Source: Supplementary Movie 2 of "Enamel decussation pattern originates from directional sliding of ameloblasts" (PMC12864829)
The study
The authors use multicolour genetic lineage tracing and live imaging in the continuously growing incisors of adult mice to study Sox10-expressing dental epithelial cells, their descendants, and how the enamel pattern forms.

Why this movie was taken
It looks at cell behaviour in the labial cervical loop, the epithelial region at the apical end of the incisor that produces ameloblasts. Its layers include the outer enamel epithelium, stellate reticulum and inner enamel epithelium; none is labelled in the frames. The sample is a living incisor explant from a Sox10-CreERT2/R26-Confetti mouse given tamoxifen, kept at 37 °C. Sox10-expressing cells and their descendants carry a Confetti colour, here red (RFP) and yellow (presumably YFP); unlabelled cells are not seen. Single panel, from Z-stacks. The printed clock runs from 0:00 to 5:45 h, probably one stack every 5 min. No scale bar is visible in the two frames supplied. Whether this is confocal or light sheet, and whether drift was corrected here, is not stated.

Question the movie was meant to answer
How do labelled cells in the labial cervical loop behave over several hours, and do they keep their positions?

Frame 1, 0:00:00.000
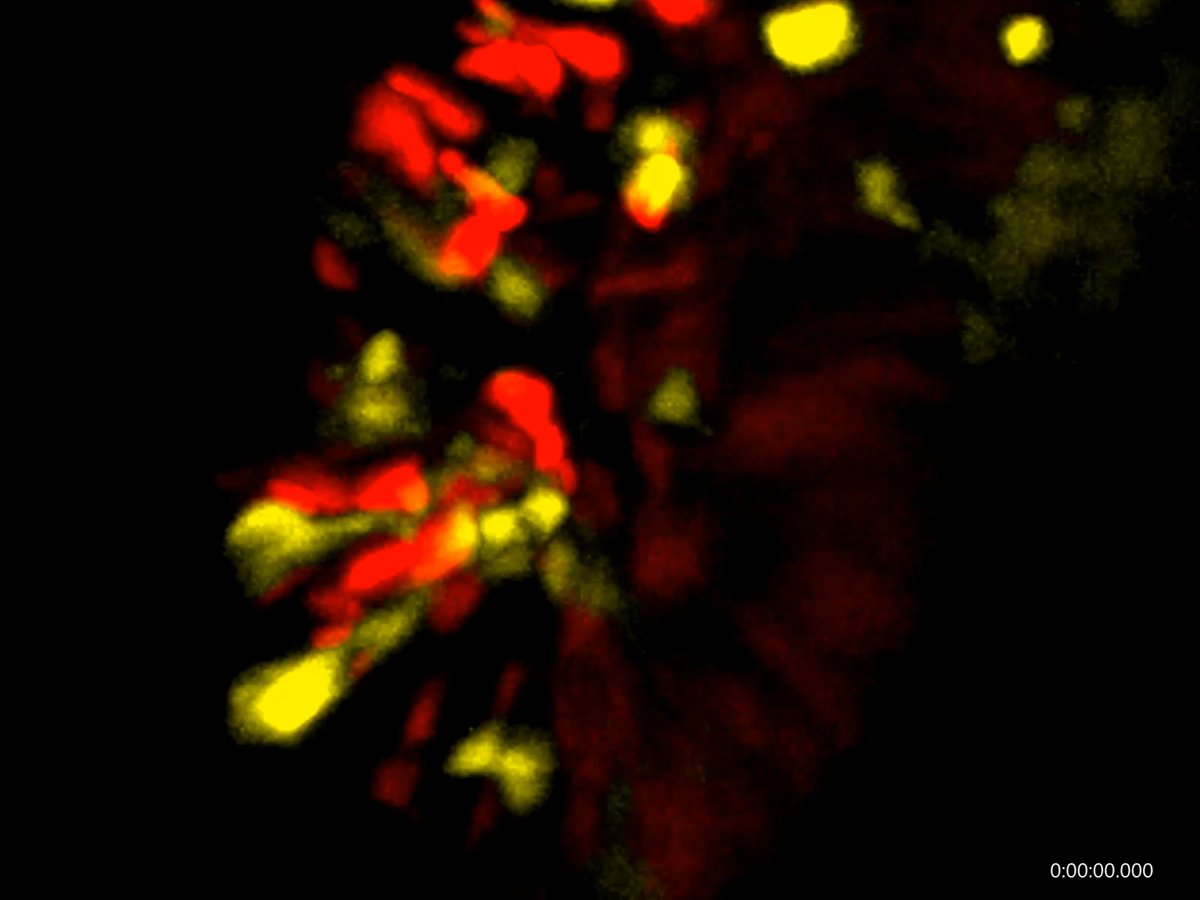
The labial cervical loop keeps the mouse incisor supplied with enamel-forming cells. From other work, epithelial stem and progenitor cells here feed the ameloblast lineage and also contribute to stellate reticulum, outer enamel epithelium and stratum intermedium (PMC7511944). The outer enamel epithelium encloses the loop, and stellate reticulum fills its core.

Tamoxifen briefly activates Cre in Sox10-expressing cells, which recombine Confetti at random and pass their colour to every descendant. RFP and YFP therefore record ancestry, not current Sox10 expression, and the unlabelled neighbours are present but unseen. The movie asks whether these cells hold their places or move, change shape and exchange neighbours over several hours.

At the start the epithelium is a sparse mosaic. Along one flank, slender RFP and YFP cells lie side by side in a fan, some with a swollen outer end and a thin process reaching toward the core, as expected of tall, polarised epithelial cells whose nuclei sit at different heights. This may be outer enamel epithelium. Rounder, more isolated cells elsewhere may belong to the stellate reticulum. RFP and YFP cells intermingle; where the two overlap, cells probably lie at different depths. The faint RFP forms radial bands along the opposite curved edge, so it is probably another tall epithelial layer, weakly labelled or deeper, and perhaps inner enamel epithelium. One frame cannot yet show motility or division.

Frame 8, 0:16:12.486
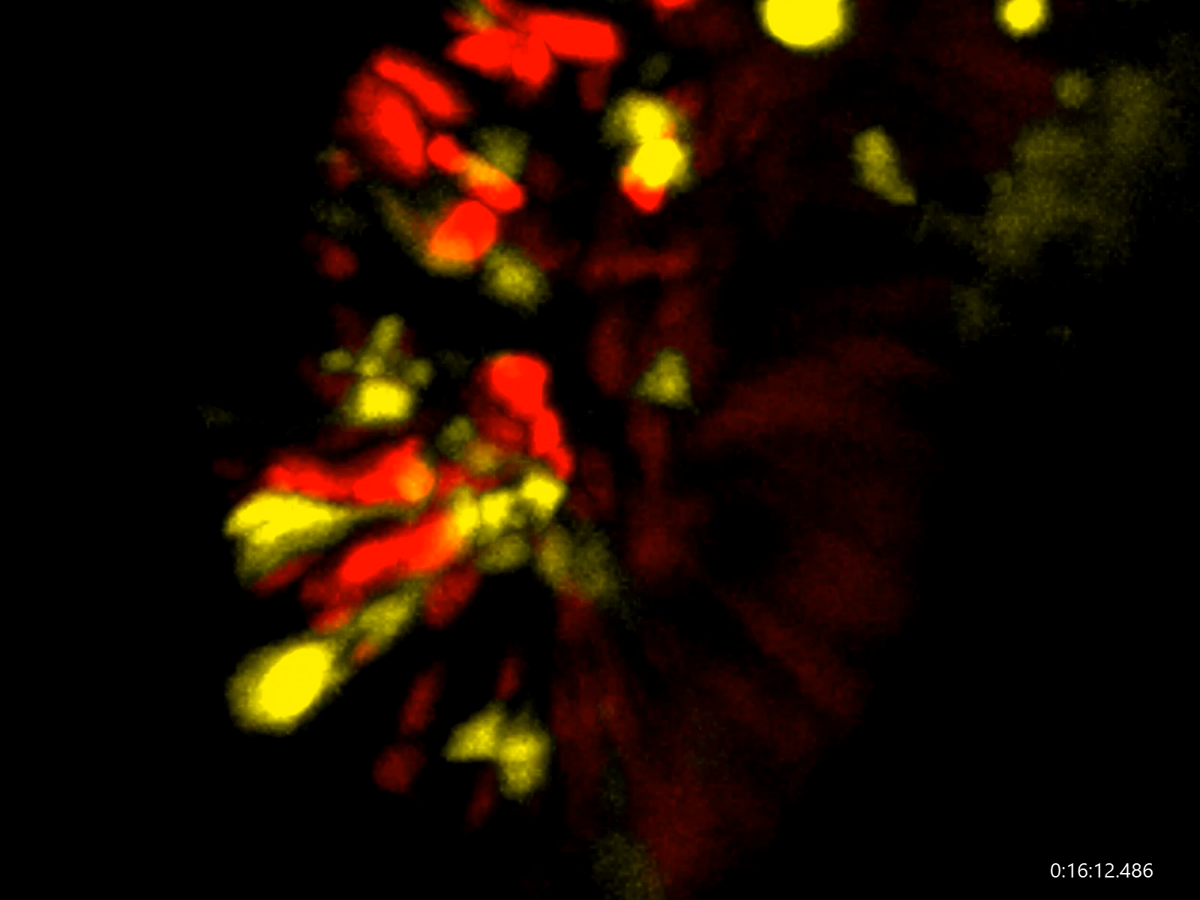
Individual epithelial cells are reshaping within minutes, while the mosaic around them keeps its order. Nearly all labelled cells shift together by a similar small amount, so this is drift or bulk tissue movement, not migration. Within the fan, RFP and YFP cells keep their neighbours and orientation.

Above the fan, a YFP structure changes most. Its diffuse, triangular inner body becomes compact and bright, while the bright oval that already sat outside it at 0:00 gives way to a thin stalk and several small knobs. One cell may be pulling cytoplasm into its body while actin-driven processes extend or retract, or two touching cells may be reshaping together; early apoptotic blebbing is an alternative, and a small focus shift could add to the brightening.

Nearby, the angled RFP structure resolves into a slender cell and a rounder one with a narrow gap between them. These are probably two adjoining cells, one shortening as its contact loosens. No mitotic rounding came before the separation, so division is not established, though the newly rounded cell could be approaching mitosis.

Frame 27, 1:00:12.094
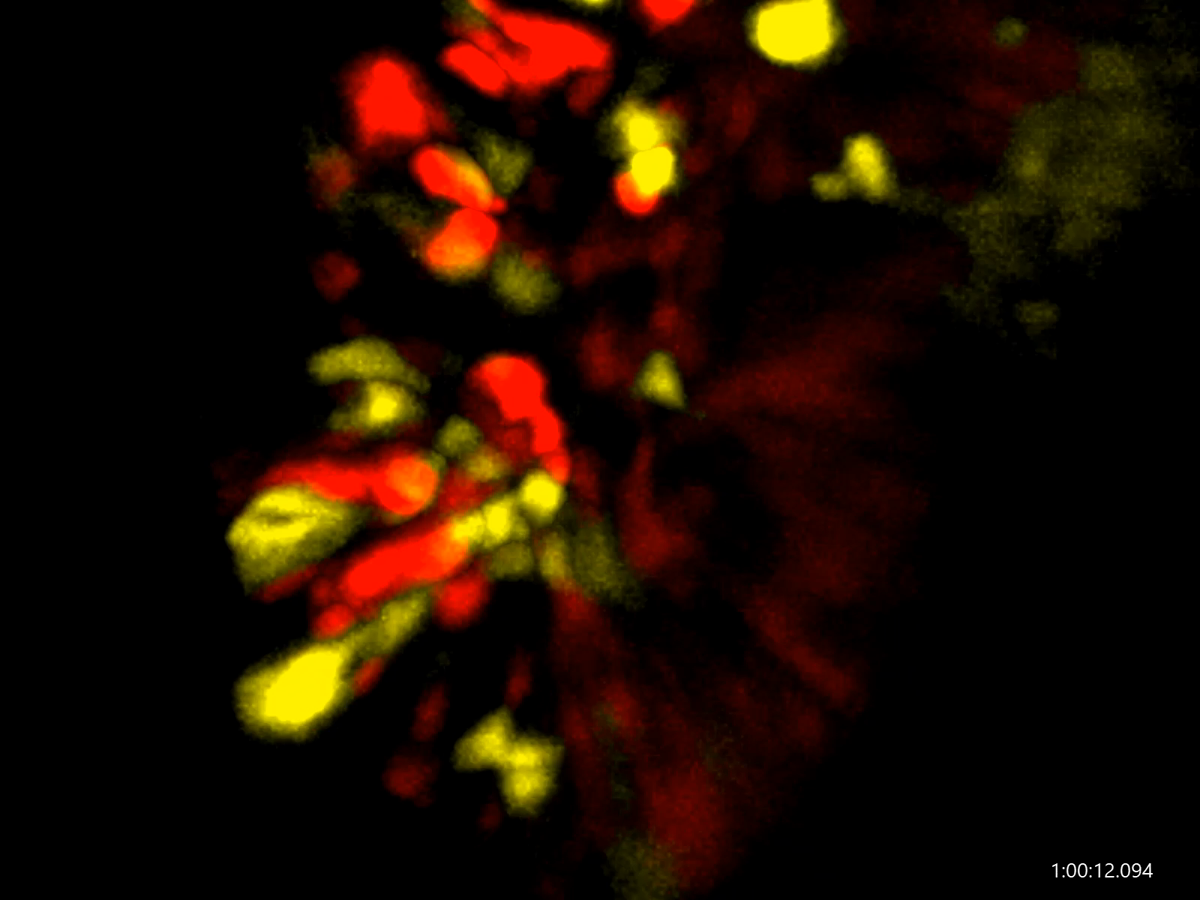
The labelled epithelial cells remodel their outlines much more than they change places: over 44 minutes the fan keeps its neighbours and order while individual cells spread, shorten or extend processes. Above the fan, the YFP knobs and stalk gradually merge into a broad, crescent-shaped cap beside the compact bright body. Merging instead of scattering argues against the apoptotic blebbing I raised earlier; the cap may be a protrusion of the same cell or a second, spreading YFP cell.

The slender RFP cell nearby shortens and thickens, loosening from the RFP cells above but still meeting its rounder neighbour, which has not divided. In the fan, one tapered YFP cell broadens around a dim centre, perhaps as its narrow process retracts or tilts out of depth.

Far from the fan, an isolated YFP cell loses its tail and puts out a lobe on the opposite side, probably by actin remodelling. Near it, a small round YFP cell dims by more than half between about 0:25 and 0:30, partly recovers, and is a faint spot at 1:00. It may be leaving the imaged depth, fading or dying; the isolated cell beside it does not dim.

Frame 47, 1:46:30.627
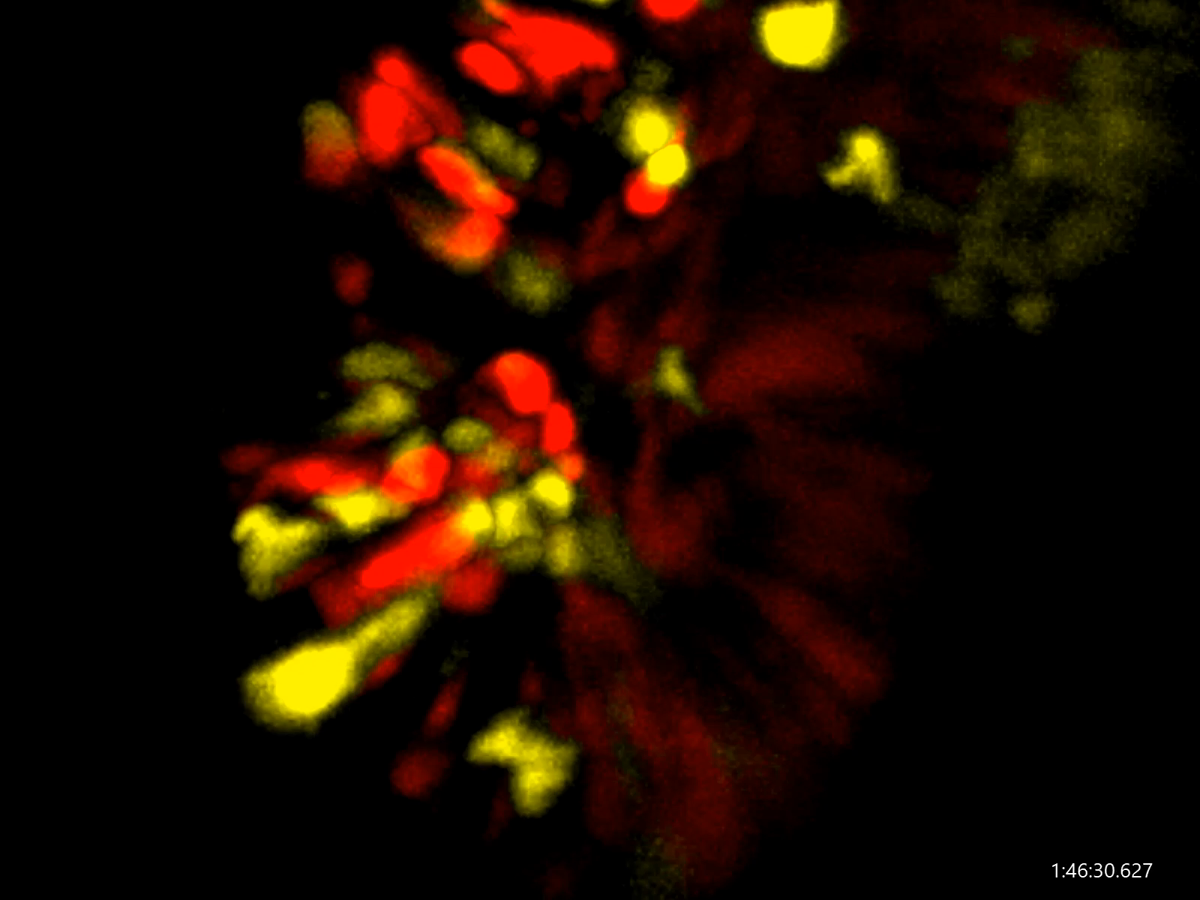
The fan cells are now deforming along its long axis, squeezing between neighbours without trading places. The broad YFP cell with the dim centre narrows by about 1:16 and pushes a process inward between two RFP cells, which stay on either side. This is probably cytoplasm flowing along a tall epithelial cell. By 1:42 it resolves abruptly into an outer, irregular body and a separate inner one. Division is possible, but there was no rounding beforehand. Most other fan cells change little in that step, so the waist has more probably pinched than the whole focal depth shifted.

Above the fan, the YFP cap bends, then by 1:23 its outer end breaks into faint fragments that fade by 1:46, while the rest stays beside the bright body. My case against apoptosis is therefore weaker, although a retracting protrusion could also leave fragments.

The RFP chain deeper in the fan pinches into distinct bodies that remain in contact. Above, the rounder RFP cell spreads outward, still undivided.

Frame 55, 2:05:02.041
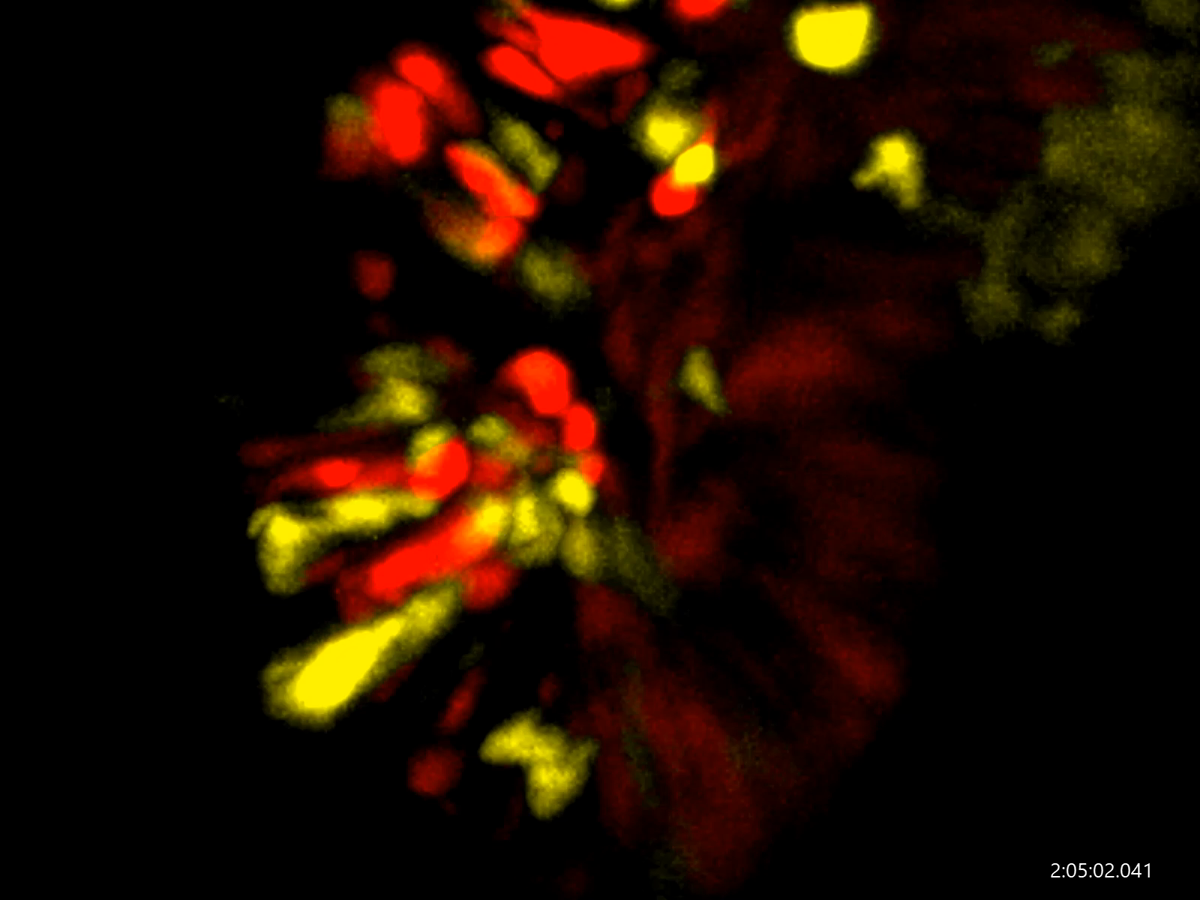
The fan cells keep their places while material shifts along their lengths. The YFP cell that looked split into outer and inner bodies at 1:46 is joined again by 1:56, and its inner part lengthens into a thin arm wedged between the same RFP neighbours. This weakens the division reading: a single cell whose waist refilled, or two touching cells seen at slightly different depths, fits better.

The club-shaped YFP cell nearby changes more slowly. Its swollen outer end narrows as its stalk thickens, so its contents probably move inward along its axis. Nuclear movement, as in other pseudostratified epithelia, is one possibility, but no nuclei are labelled.

Above the fan, the bright YFP body and its partner persist beside the RFP cell, the partner somewhat dimmer, without scattering further; apoptosis gains no new support. The pinched RFP chain stays in contact and no division is evident. The shift shared by nearly all cells is drift or bulk movement, not migration.

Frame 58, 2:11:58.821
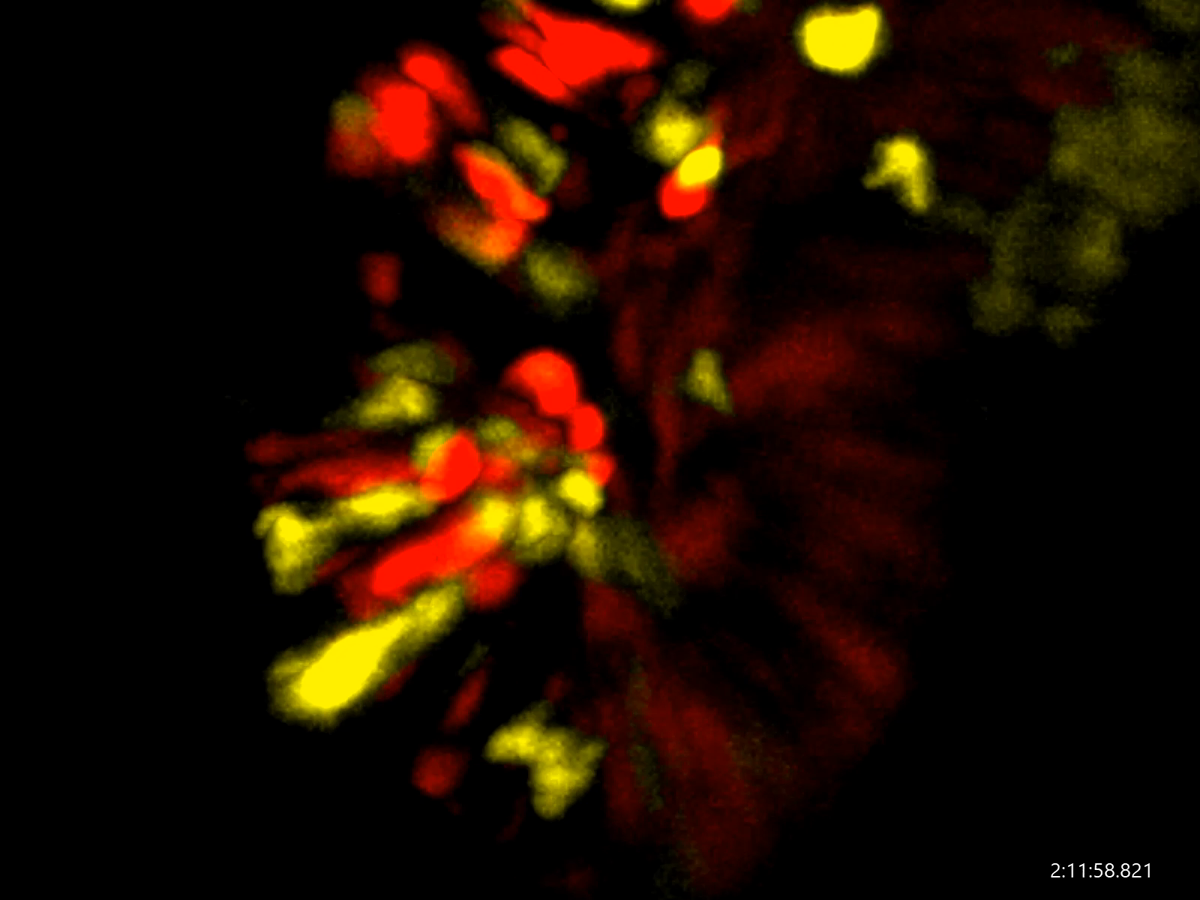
The fan cells keep redistributing their contents lengthwise while holding their places. The slender RFP cell beside the wedged YFP cell loses its compact bright knot, and its signal spreads into an even band along the cell's length. Cytoplasm is probably flowing back along a tall, thin cell, although a slight tilt or depth change could do the same. In the YFP cell, the inner arm thickens while the waist narrows again, still connected to the outer body. This repeated pinching and refilling fits a deformable cell, or two touching cells, better than a division.

Above the fan, the slender RFP cell of the angled pair draws its inner end into a point that slides slightly past its partner, and the two stay in contact. No labelled cell visibly divides, dies or swaps neighbours, and the shared shift is drift or bulk movement. All of this appears in one step after 2:09, because the earlier images look like repeats, so the pace within it is unknown.

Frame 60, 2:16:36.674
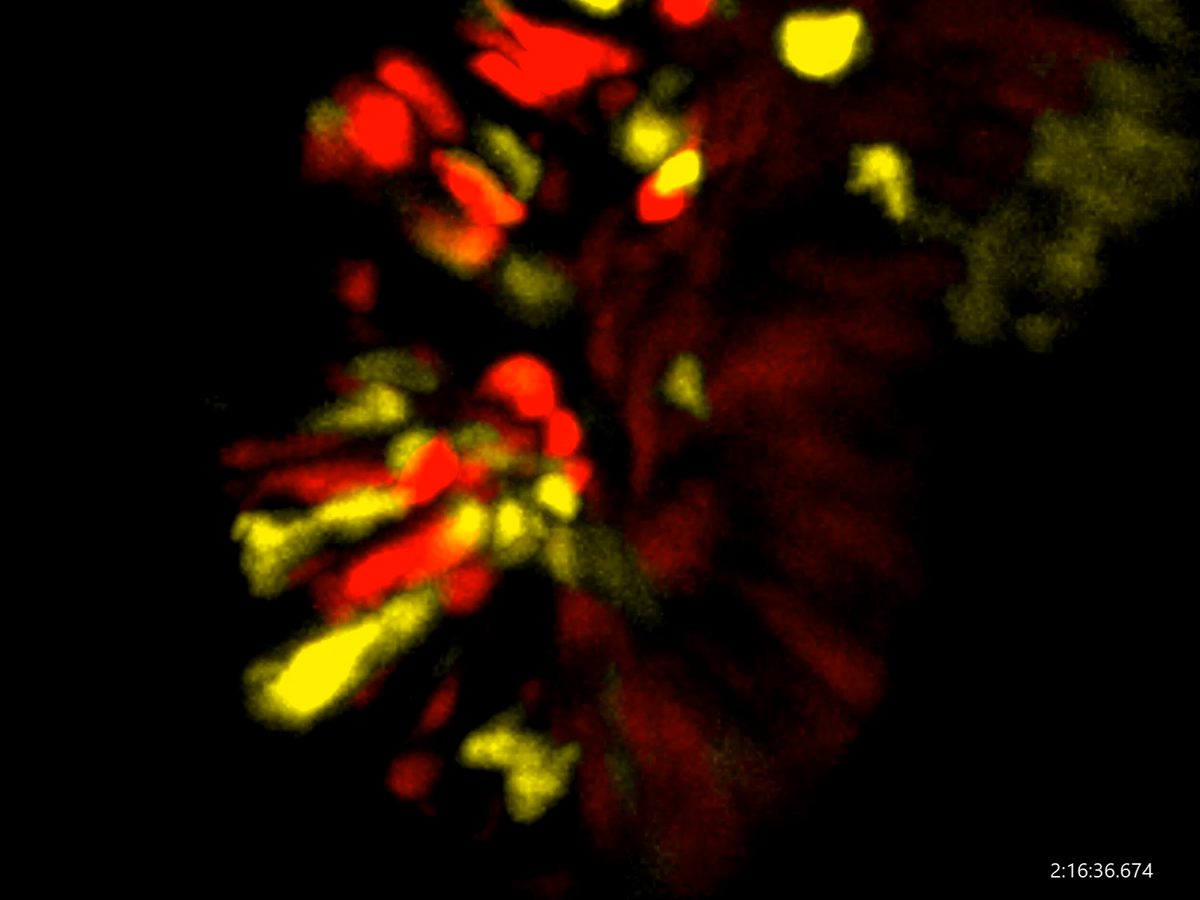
The labelled epithelium moves almost as one piece, but this step is probably not tissue behaviour. RFP and YFP cells in the fan, the cells above it and the isolated cells far from it all jump the same way by nearly the same amount, and the jump undoes most of the slow drift that built up since 1:56. That fits recentring of the field better than crawling or deformation. A much smaller difference between the far side and the fan remains, compatible with a slight tilt or rotation of the explant.

Within that shared shift, neighbours and order hold. The wedged YFP cell's outer body slims while its waist stays continuous with its inner arm, again favouring one deformable cell or two touching cells over division. Above the fan, the compact YFP body lengthens slightly against its RFP neighbour, and the angled RFP pair stays in contact. A tilt could produce such small outline changes, so active remodelling is only probable. No labelled cell visibly divides or fragments.

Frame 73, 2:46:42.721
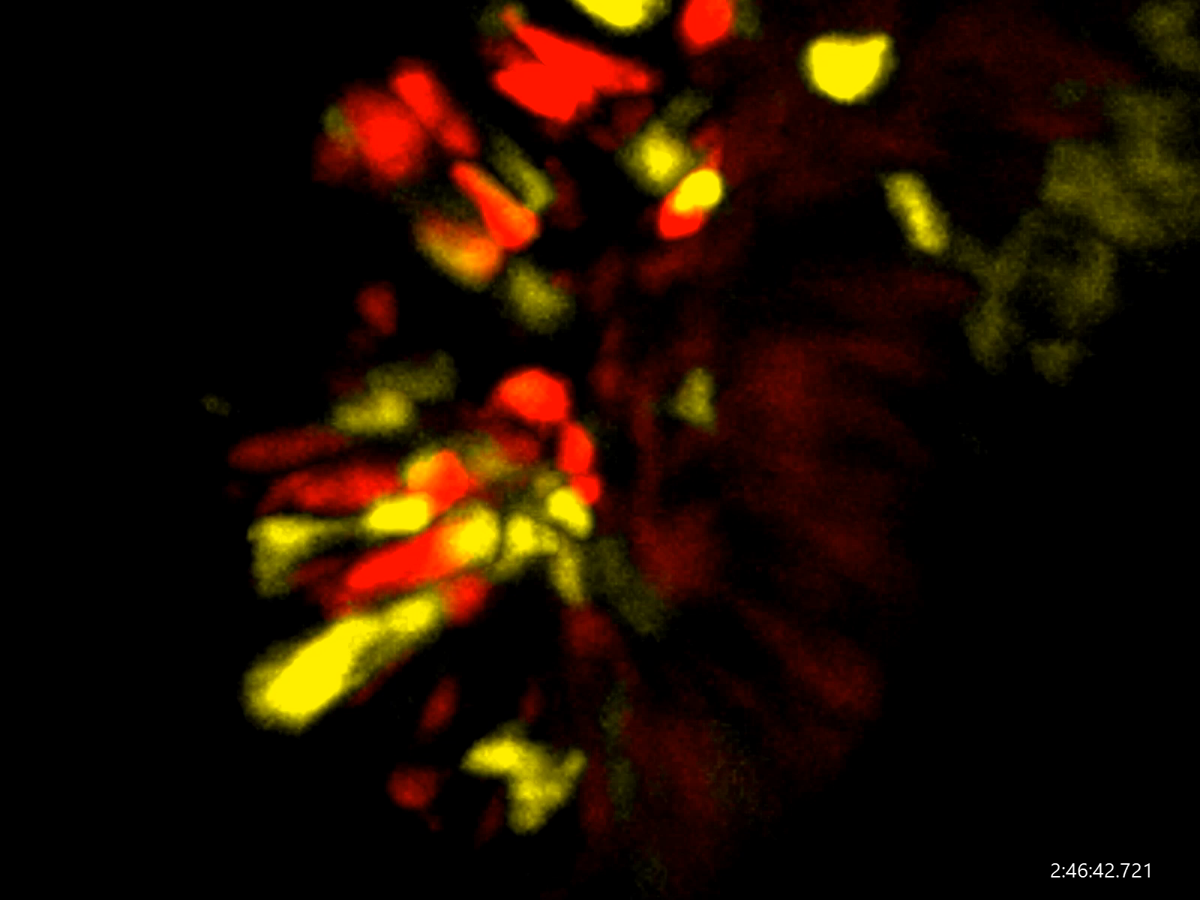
Two YFP cells reshape over these 30 minutes without leaving their neighbourhoods. In the wedged fan cell, signal gathers progressively at the inner end: its outer body dims and slims, its waist becomes a fine thread, and from about 2:37 the inner part shortens into a bright, compact body, still flanked by the same RFP neighbours. This is probably cytoplasm, perhaps with the nucleus, moving inward along a tall cell. Two touching cells remain possible, and because the inner body is compacting, so does preparation for mitosis, but nothing divides.

Far from the fan, the isolated YFP cell draws in its side lobe by about 2:33 and straightens into a smooth rod, probably through actin-driven retraction while staying anchored.

The angled RFP pair stays in contact, its slender member becoming more club-shaped. The cells above the fan shift more than the fan's lower edge, so slight explant rotation or tissue deformation, not crawling, explains most displacement.

